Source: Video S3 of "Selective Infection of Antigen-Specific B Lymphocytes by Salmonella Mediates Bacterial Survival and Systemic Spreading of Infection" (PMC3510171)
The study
The authors let primary human B cells, isolated from the blood of healthy donors, take up GFP-expressing Salmonella typhimurium through the B cell receptor, and follow what becomes of the bacteria and the host cells over many hours.

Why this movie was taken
It tests whether the condition of the host B cell matters for the bacteria inside it. B cells were infected with anti-B-cell-receptor coated GFP-Salmonella and then treated with Edelfosine, an alkyl-lysophospholipid used to induce apoptosis. Living cells were filmed by widefield microscopy at 37°C (63x objective). Left panel: GFP signal (green), which reports the bacteria. Right panel: the transmission image of the same field, described as having GFP projected on it, although green is not evident there in the first and last frames. One image every 30 min, 31 frames, about 15 h in total; no clock or scale bar is printed.

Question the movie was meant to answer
After Edelfosine treatment, do the GFP signal and the appearance of the B cells change over time, and if so, when and how are the changes related?

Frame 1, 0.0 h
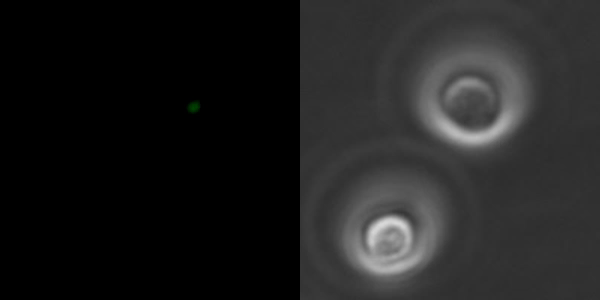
Two primary human B cells from blood sit apart, and one appears to carry Salmonella. Resting B cells are small and round, mostly nucleus with a thin rim of cytoplasm. They are not classic phagocytes, but when the B cell receptor binds a particle, its signalling can drive internalisation. Here, anti-receptor antibody on the bacteria makes any B cell behave as if it were Salmonella-specific. In other work, intracellular Salmonella uses type III secretion effectors to shape its vacuole and restrain its own growth or destruction.

GFP reports bacteria that hold intact, folded protein; its brightness reflects bacterial number and expression, so a faint signal need not mean dead bacteria. One small, dim focus lies over the upper cell if the two panels are registered, consistent with one or a few bacteria inside, though widefield cannot exclude attachment to the surface. The lower cell has no detectable GFP and may serve as an uninfected neighbour.

Edelfosine inserts into membranes and can trigger apoptosis through lipid-raft clustering of death receptors and through ER and mitochondrial stress. The test is whether a failing host releases bacteria from restraint. Both cells are still rounded and free of obvious blebs; the lower one looks smaller and more refractile, which could be early shrinkage or merely a different focal height.

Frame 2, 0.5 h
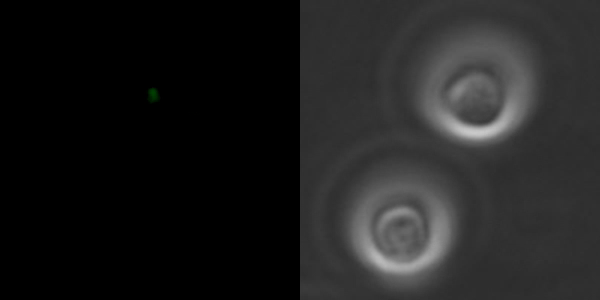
The GFP-Salmonella focus has swung across the upper B cell without gaining signal, so there is no sign yet of bacterial growth. It has moved most of a cell diameter relative to its host, which itself barely shifted, and with the two panels laid directly over each other it lies within the host's outline at both times, now at the opposite flank, where the contour has become slightly uneven. A loosely attached, round B cell could carry a vacuole that far by rolling or by rearranging its cytoplasm. In the study's companion film of an infected primary B cell with no reported Edelfosine, a GFP rod swings around its host in the same way, so this is probably ordinary behaviour of a living host. A bacterium stuck to the surface would be carried round too, so internalisation is not proven, but one drifting free beside the cell is now unlikely.

The lower B cell no longer looks condensed: its bright inner rim has softened and its outline is broader. That argues against the early shrinkage suggested before and favours a change in focal height or cell orientation. Neither cell blebs or fragments, so Edelfosine has not yet produced recognisable apoptosis.

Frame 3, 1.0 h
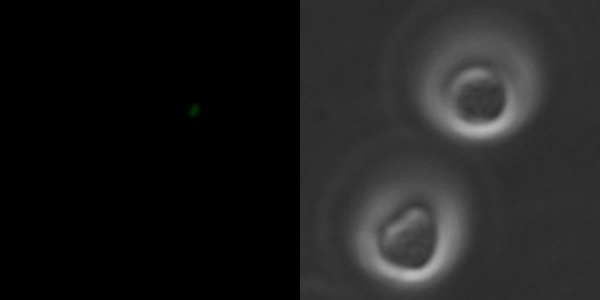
The lower B cell, which has no detectable GFP-Salmonella, has lost its round shape: one side has flattened and the cell now tapers to a blunt corner, while its edge stays smooth and continuous. Reshaping like this probably reflects the actomyosin cortex pulling unevenly, as when a lymphocyte polarises or probes its surroundings. Early Edelfosine stress on membrane and cortex could also deform it, but without blebs or fragments, apoptosis cannot be called.

The bacterial focus has swung back by most of a cell diameter and still lies within the outline of the upper B cell. That cell has barely moved, and its uneven flank has rounded out. A vacuole carried round by a turning cell fits two such swings, as does a bacterium tethered to the surface; a freely drifting one would hardly stay within the outline each time. The focus is smaller and its signal about a third weaker, as when a bacterium tilts or leaves the focal plane, and gives no evidence of growth.

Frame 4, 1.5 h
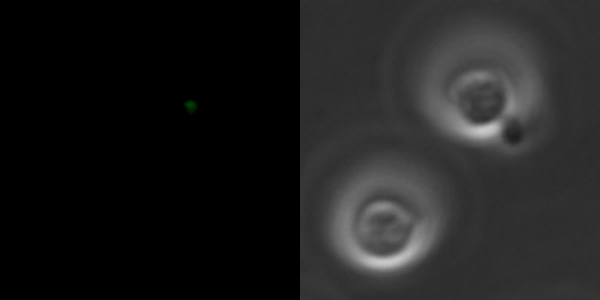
The lower B cell has largely rounded up again and shifted by roughly half a cell diameter, keeping only a small pointed corner on one side. Recovering its shape takes a cortex that can still relax and re-tension, so the earlier tapering was probably ordinary lymphocyte shape change rather than lasting Edelfosine damage. The shift could be crawling or passive drift.

A compact, dense body, about a third of the cell's width, now touches the upper B cell. No GFP lies at the matching place, so it is probably not a fluorescent Salmonella, unless it moved between the two exposures. It could be a bleb or apoptotic body, which would be a first sign of drug effect, or a platelet or cell fragment that drifted in. The host remains round and has not clearly shrunk, so its origin stays open.

The GFP-Salmonella focus lies inside the outline of that cell, on the same side as the dense body but clearly separate from it, and has moved only slightly. It has regained about a third of its signal, back to its starting level, which fits a return to focus or a turn rather than growth.

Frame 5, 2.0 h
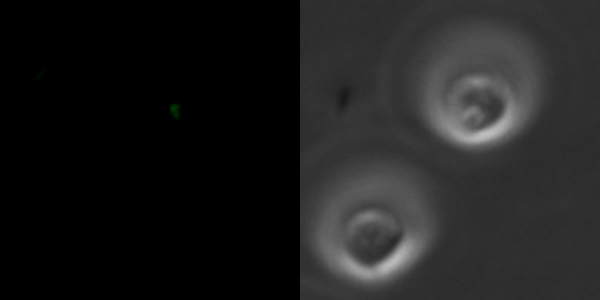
Both B cells are reshaping without breaking up. The lower one has drawn out again into a blunt point with a flattened side, and the upper one has lost its even round outline. Repeated tapering and rounding fits a cortex still contracting and relaxing, though a shared focus change may exaggerate it. The upper cell also shows a small, bright, vacuole-like patch near its edge, and the GFP-Salmonella focus lies on it. That coincidence suggests a compartment holding the bacterium, possibly a spacious vacuole, although a membrane fold or bright optics around a surface bacterium could look alike. Neither cell blebs.

The dense body has left the upper cell, so it was at most loosely held. A slender dark body now lies free beside that cell, and a faint, elongated GFP signal appears about a third of a cell diameter from the matching place. They are probably one extracellular Salmonella that moved between the two exposures. It is unclear whether this is the dense body seen earlier, turned on its side.

The main bacterial focus has shifted about a quarter of a cell diameter and become irregular, possibly two bacteria or one tilted, but is no brighter: no clear growth.

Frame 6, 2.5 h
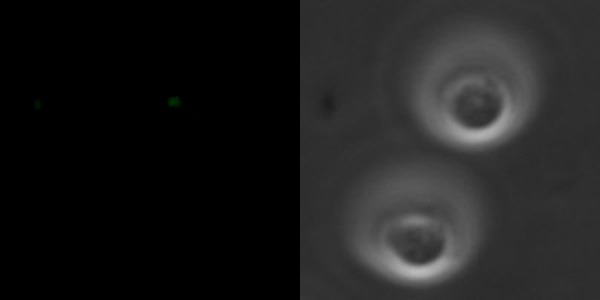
The lower B cell has moved about three-quarters of its own diameter within half an hour while the upper one stayed almost in place, so stage drift cannot explain it. Slow crawling, or rolling of a weakly attached cell, is likely. Its pointed end has rounded off and a different flank is now straight, as expected if the cortex is still redistributing tension. Upper-cell roundness has also returned. The vacuole-like patch that coincided with the bacterium has faded while the GFP-Salmonella focus stays inside the outline, so the patch was transient: a compartment that shrank, turned or left the focal plane, or a fold. Neither cell blebs or visibly shrinks.

The weak GFP signal away from the cells now lies within about a sixth of a cell diameter of the free dark body, and both have moved the same way since 2.0 h. This makes an extracellular Salmonella very likely, the small remaining gap being its movement between exposures. By contrast, the main focus keeps to the upper B cell, which supports its association with that cell but does not prove internalisation. That focus has become more compact without brightening, so bacterial growth is still not evident.

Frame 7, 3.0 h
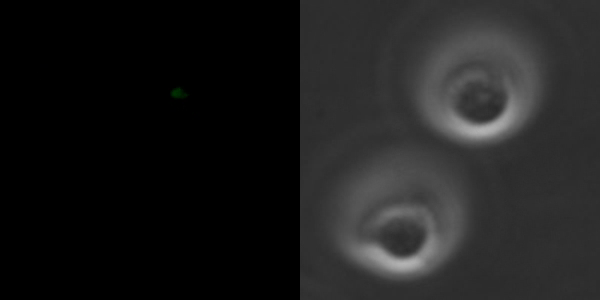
The lower B cell has become polarised: its main body is narrower and rounder, and a broad, tapering extension with a concave neck now projects from the flank that was straight. The cell has moved about a third of its diameter relative to the upper cell, toward the side bearing the extension, which fits a leading protrusion pushed out by actin. Crawling is therefore more likely than passive rolling. A drug-induced bleb would usually be rounder and more sharply pinched, and there are no fragments, so apoptosis is still not evident.

The GFP-Salmonella focus and the upper B cell have made nearly the same small shift, which strengthens their association without separating internalisation from firm attachment. The focus is now elongated, with a tapered end, but not convincingly brighter, so growth is unproven.

The free dark body and the weak GFP signal have disappeared together, supporting one extracellular bacterium that drifted away or left focus.

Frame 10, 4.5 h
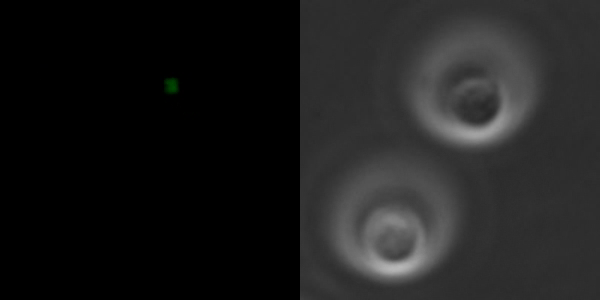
Both B cells have stopped reshaping, while the GFP-Salmonella signal has roughly doubled. The lower cell's extension first thinned to a narrow process with a small, dark, GFP-negative body at the tip, then vanished with that body by 4.0 h. The cell has since stayed round, its dark interior turned pale. Loss of cytoplasm through a leaky membrane after Edelfosine would fit, but so would a cell sitting at a different height. The tip body could be a shed fragment or adhering debris. Because the cell did not advance towards its extension, my reading of a leading protrusion now looks weak.

The upper cell changes too: from 4.0 h its dark core becomes smaller and off-centre, leaving a pale arc and then a second dark crescent along one flank. This could be condensation or displacement of its nucleus, or merely tilt or a different focal height; it keeps a smooth outline and does not bleb.

The GFP-Salmonella focus has become rounder and broader and no longer swings across its host, holding its place near the cell centre. The rise, nearly all between 3.0 and 4.0 h, is what one division would give, but a bacterium turning or coming into focus would do the same, and the signal then levels off.

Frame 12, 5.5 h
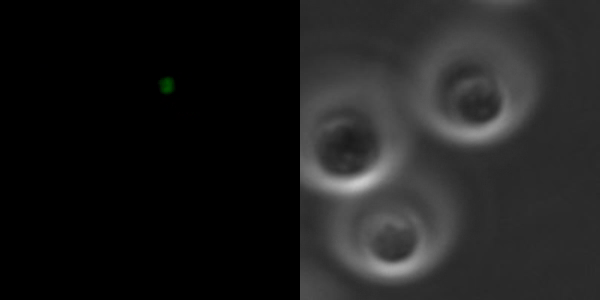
A third B cell-like round cell has joined the pair, coming to rest beside the lower cell, with the edges of others appearing at the field margins. It was absent at 5.0 h, so it arrived within half an hour. Several cells arriving together while the residents barely moved suggests that loose cells are settling or drifting in, though crawling is possible. The newcomer has a dark, well-defined interior and no detectable GFP-Salmonella, but it lies near the edge of the field.

The lower cell's interior has darkened again, in step with its fading bright inner rim. Cytoplasm lost through a leaky membrane would not return, so my suggestion that this cell was starting to die now looks weak; a change in height is more likely. It remains paler than its neighbours, with a notched inner outline, so stress is not excluded.

The GFP-Salmonella focus has shifted slightly but remains associated with the upper cell, at similar size and brightness. Neither bacterial growth nor host breakdown is evident.

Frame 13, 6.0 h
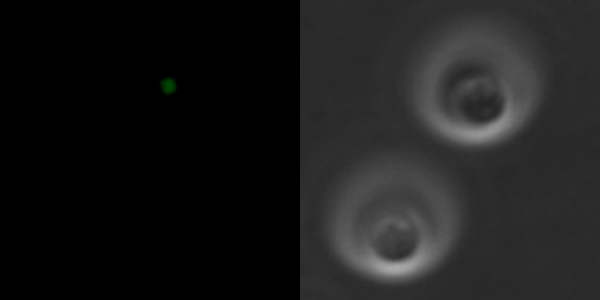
The third B cell has left within half an hour of arriving, and the cells at the field margins have gone too. It therefore made no lasting contact with the residents, and "coming to rest" in my last note was wrong: these cells were passing through or only briefly lodged. Their joint departure, while the two residents held position, favours loose cells carried by fluid movement, though active crawling is possible. The newcomer leaves no fragments or ghost behind, so there is no sign that it burst here.

The residents are probably better attached. Both stay round and smooth-edged; the lower one keeps its notched, paler interior, and the upper one keeps its off-centre dark core with a dark crescent along the opposite flank, so any Edelfosine stress is not visibly progressing.

The GFP-Salmonella focus sits on the pale region between that core and the crescent. It and both cells have made one tiny common shift, which is stage drift. The signal, about twice its starting level since 4.0 h, has not risen further, so six hours in there is no sustained bacterial growth.

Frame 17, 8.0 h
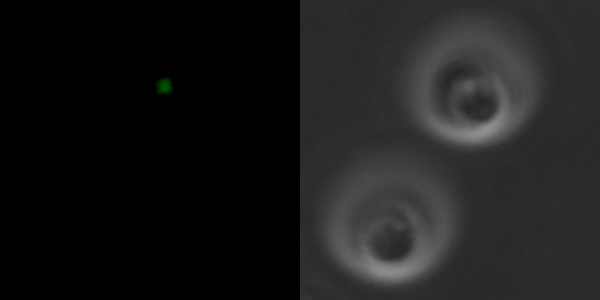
Both B cells have become still: for two hours neither extends, tapers or crawls, in contrast to the first three hours, when the lower cell reshaped almost every frame. The Salmonella focus, which early on swung across most of its host in half an hour, now hardly moves relative to it. In the companion film of an infected primary B cell with no reported Edelfosine, the bacterium keeps swinging around the cell to the end, so stillness is not simply what infected B cells do in this chamber. Edelfosine may be damping the actomyosin cortex or draining ATP, or the cells may already be dying, although firmer attachment could also quieten them. Neither blebs or fragments, so classical apoptosis is not evident. The lower cell's bright rim fades by about a fifth and the upper cell's much less; unequal fading suggests that flattening or lost refractility adds to any focus drift.

The GFP focus stays compact and only slightly brighter, so any growth is very slow. Bacteria held in a restrictive vacuole would behave this way, as would non-dividing bacteria on the surface.

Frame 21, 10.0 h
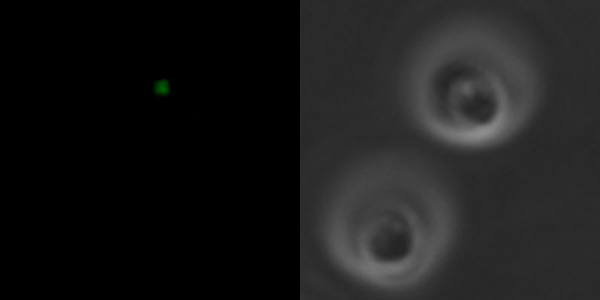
The two B cells remain motionless and intact in outline through ten hours, and the Salmonella with the upper cell still shows no growth. In rich medium at 37°C, Salmonella can double in well under an hour, so a GFP focus this constant in size and brightness means its bacteria are hardly dividing. In earlier work primary human B cells keep Salmonella alive but non-replicating after uptake through the B cell receptor, within a vacuole (PMC2946406). The same restraint would explain this focus, but so would antibiotic in the medium or bacteria that are no longer viable, since GFP is stable and can outlast growth. The focus creeps slightly across its host, too little to separate vacuole movement from cell rotation; a pale spot in the host still lies beneath it, as a vacuole might.

The lower cell's bright rim fades by another quarter while the upper cell's hardly changes, so shared focus drift cannot be the whole cause. This cell may be flattening, tilting or losing refractility under Edelfosine. Its interior stays dark, which gives no support for leakage, and neither cell blebs or fragments: apoptosis is still not evident.

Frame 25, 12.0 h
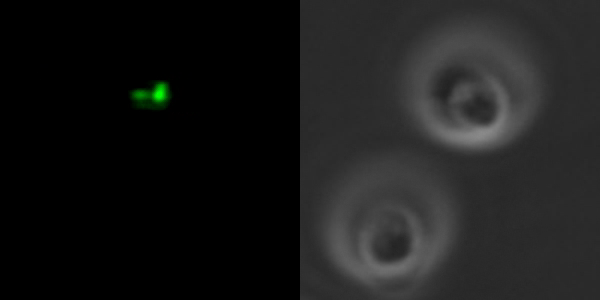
The Salmonella with the upper B cell have probably escaped their long restraint and begun to multiply. The GFP focus stays compact and dim until 11.0 h. By 11.5 h it is elongated, with a weaker second focus beside it and nearly twice the signal; by 12.0 h the signal is about six times that of 11.0 h and spread over at least two or three merging bodies. Nearly fourfold in the last half hour is too fast for division alone, so bacteria must also be making more GFP or turning into focus. Recruitment of outside bacteria is not excluded, though none is seen arriving. Viable bacteria after a long lag now seem likely, weakening my suggestion of dead ones.

The first body lies on the pale spot in the host and the second extends into the dark crescent along its flank, so the growth spreads within the host's outline; lying on its surface there remains possible. Both B cells still look round, without blebs or rupture, but they have been motionless for hours. Growth therefore begins in a host that had already fallen still, not in a visibly healthy one. Edelfosine may have impaired vacuole integrity, ATP supply or killing capacity beforehand, which transmission imaging would miss. In epithelial cells, Salmonella that reach the cytosol can replicate to far higher numbers than those in vacuoles (PMC3374820), but this movie does not report vacuole rupture.

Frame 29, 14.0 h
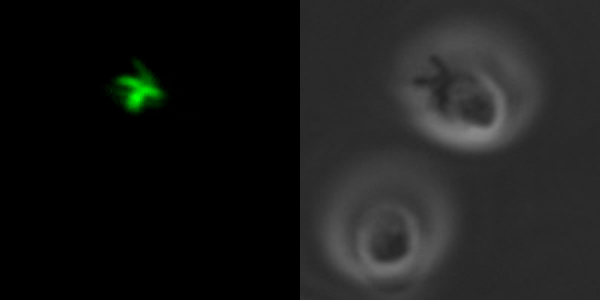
The Salmonella multiply more slowly and then splay outward across one flank of the upper B cell. The GFP signal changes from a bent pair of bodies at 12.5 h to at least four joined rods by 13.5 h, rising a little over twofold from 12.0 h, or one doubling in somewhat more than an hour. Between 13.5 and 14.0 h it does not rise, yet the rod tips reach further out, so straightening or sliding of rods, rather than new growth, may account for much of the late spread; rods overlapping or leaving focus could hide some growth. No outside bacteria are seen arriving, so recruitment is less likely.

The dark crescent thickens into a pointed mass at 13.0 h, and from 13.5 h dark branches in transmission match the GFP arms closely when the panels are directly overlaid, which places the bacteria firmly on that flank. By 14.0 h the rods extend into the cell's halo and the flank's outline is broken, while the opposite rim stays intact. Bacteria pushing out through a weakened host membrane would look like this, as would growth from the surface; antibody may hold them together. The equally treated, GFP-negative neighbour stays round, so this local damage probably reflects the bacteria more than Edelfosine alone. Neither cell shows apoptotic blebbing.

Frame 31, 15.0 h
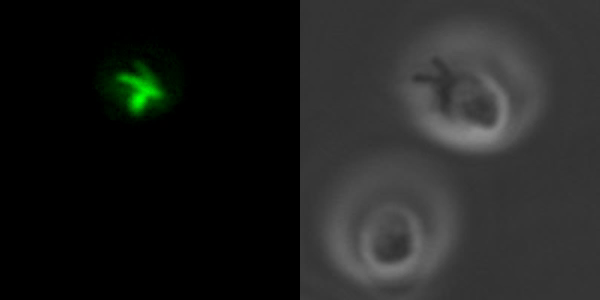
The Salmonella outgrowth has nearly stalled: over this hour the same joined rods keep their number and angle, and only one outer tip slides slightly further out, mostly before 14.5 h. GFP barely rises to 14.5 h, continuing the plateau that began at 13.5 h. The total then gains about a third by 15.0 h, but much of this gain is a faint haze that spreads around the rods while no new rods appear, so it is weak evidence of renewed growth. The haze could be protein leaking from dying bacteria or out-of-focus light. The transmission background brightens over the same two frames, so a change in illumination or display is also possible.

The rods neither swim off nor separate, so they are probably held by host remnants or antibody. If the medium contains an antibiotic, exposure through a leaky host could have arrested them; light damage is another possibility.

The infected B cell's broken flank does not widen, and its neighbour stays round, without blebs. Overall, both hosts fell still by about 4–6 h, bacterial outgrowth began at 11.5 h, and local host damage followed by 14.0 h. That order fits a drug-weakened host losing control, but this movie shows no clear apoptosis and follows one infected cell, so it does not establish cause.

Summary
Salmonella coated with anti-receptor antibody can be taken up by B cells; in earlier work primary human B cells kept it alive but non-replicating (PMC2946406). Here a single dim GFP focus stayed within the outline of the upper B cell from 0 to 11 h. It swung across its host in the first hours, roughly doubled in signal between 3.0 and 4.0 h, rose slightly to about 7 h and then stayed flat. The GFP-negative lower cell tapered, rounded and shifted until about 3.0 h and lost its extension by 4.0 h. From about 4–6 h both cells were nearly motionless, and the upper one had a smaller, off-centre dark core with a dark crescent on one flank. Between 11.0 and 12.0 h the bacterial signal rose about sixfold. By 13.5 h the bacteria formed at least four joined rods, and by 14.0 h these projected through the upper cell's broken flank. The signal was then nearly level until 14.5 h; a late rise at 15.0 h was largely haze. Edelfosine may have weakened the host's control of the bacteria. Neither cell showed clear apoptotic blebbing or fragmentation, and internalisation was never proven.

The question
The movie answers partly. The GFP change is clear: the signal is compact through 11.0 h, rises steeply by 12.0 h, and branches into rods by 13.5–15.0 h. The host changes in two steps. First, both cells stop reshaping and the bacterium stops swinging by about 4–6 h, some six hours before outgrowth. Later, only the infected cell is broken, where the rods emerge at 13.5–14.0 h; its GFP-negative neighbour stays round through 15.0 h, though its bright rim fades to about half between 4.5 and 11 h. Outgrowth therefore came after the hosts fell still but before visible rupture. In the companion film of an infected primary B cell with no reported Edelfosine, the bacterium keeps swinging around its host and does not multiply. The comparison fits a drug-impaired host losing restraint. With one infected cell in each film, no death marker, and focus changes that could mimic some host changes, cause is not established.

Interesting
1. The bacteria stayed nearly constant for hours and then grew within an hour, at first faster in GFP than division alone allows. This could mean a dormant bacterium resuming growth and GFP production or a vacuole failing. I am confident of the timing but not the cause. A growth-dilution reporter, a vacuole-rupture marker and annexin V, with and without Edelfosine, would test it.

2. The daughter rods stayed joined and splayed instead of separating, and spread further while GFP was level. Bound antibody, host remnants or incomplete division could hold them together. I am fairly sure they stayed together, but the cause is a guess. Labelled antibody and membrane and DNA dyes, with uncoated bacteria as a comparison, would distinguish these.

3. Both cells stopped moving hours before the outgrowth, unlike the host in the companion film. This could be a drug effect on cortex or ATP, early death without blebbing, or firmer attachment. I am confident of the stillness but not of its cause. Actin, ATP and membrane-integrity reporters in treated and untreated B cells would test it.

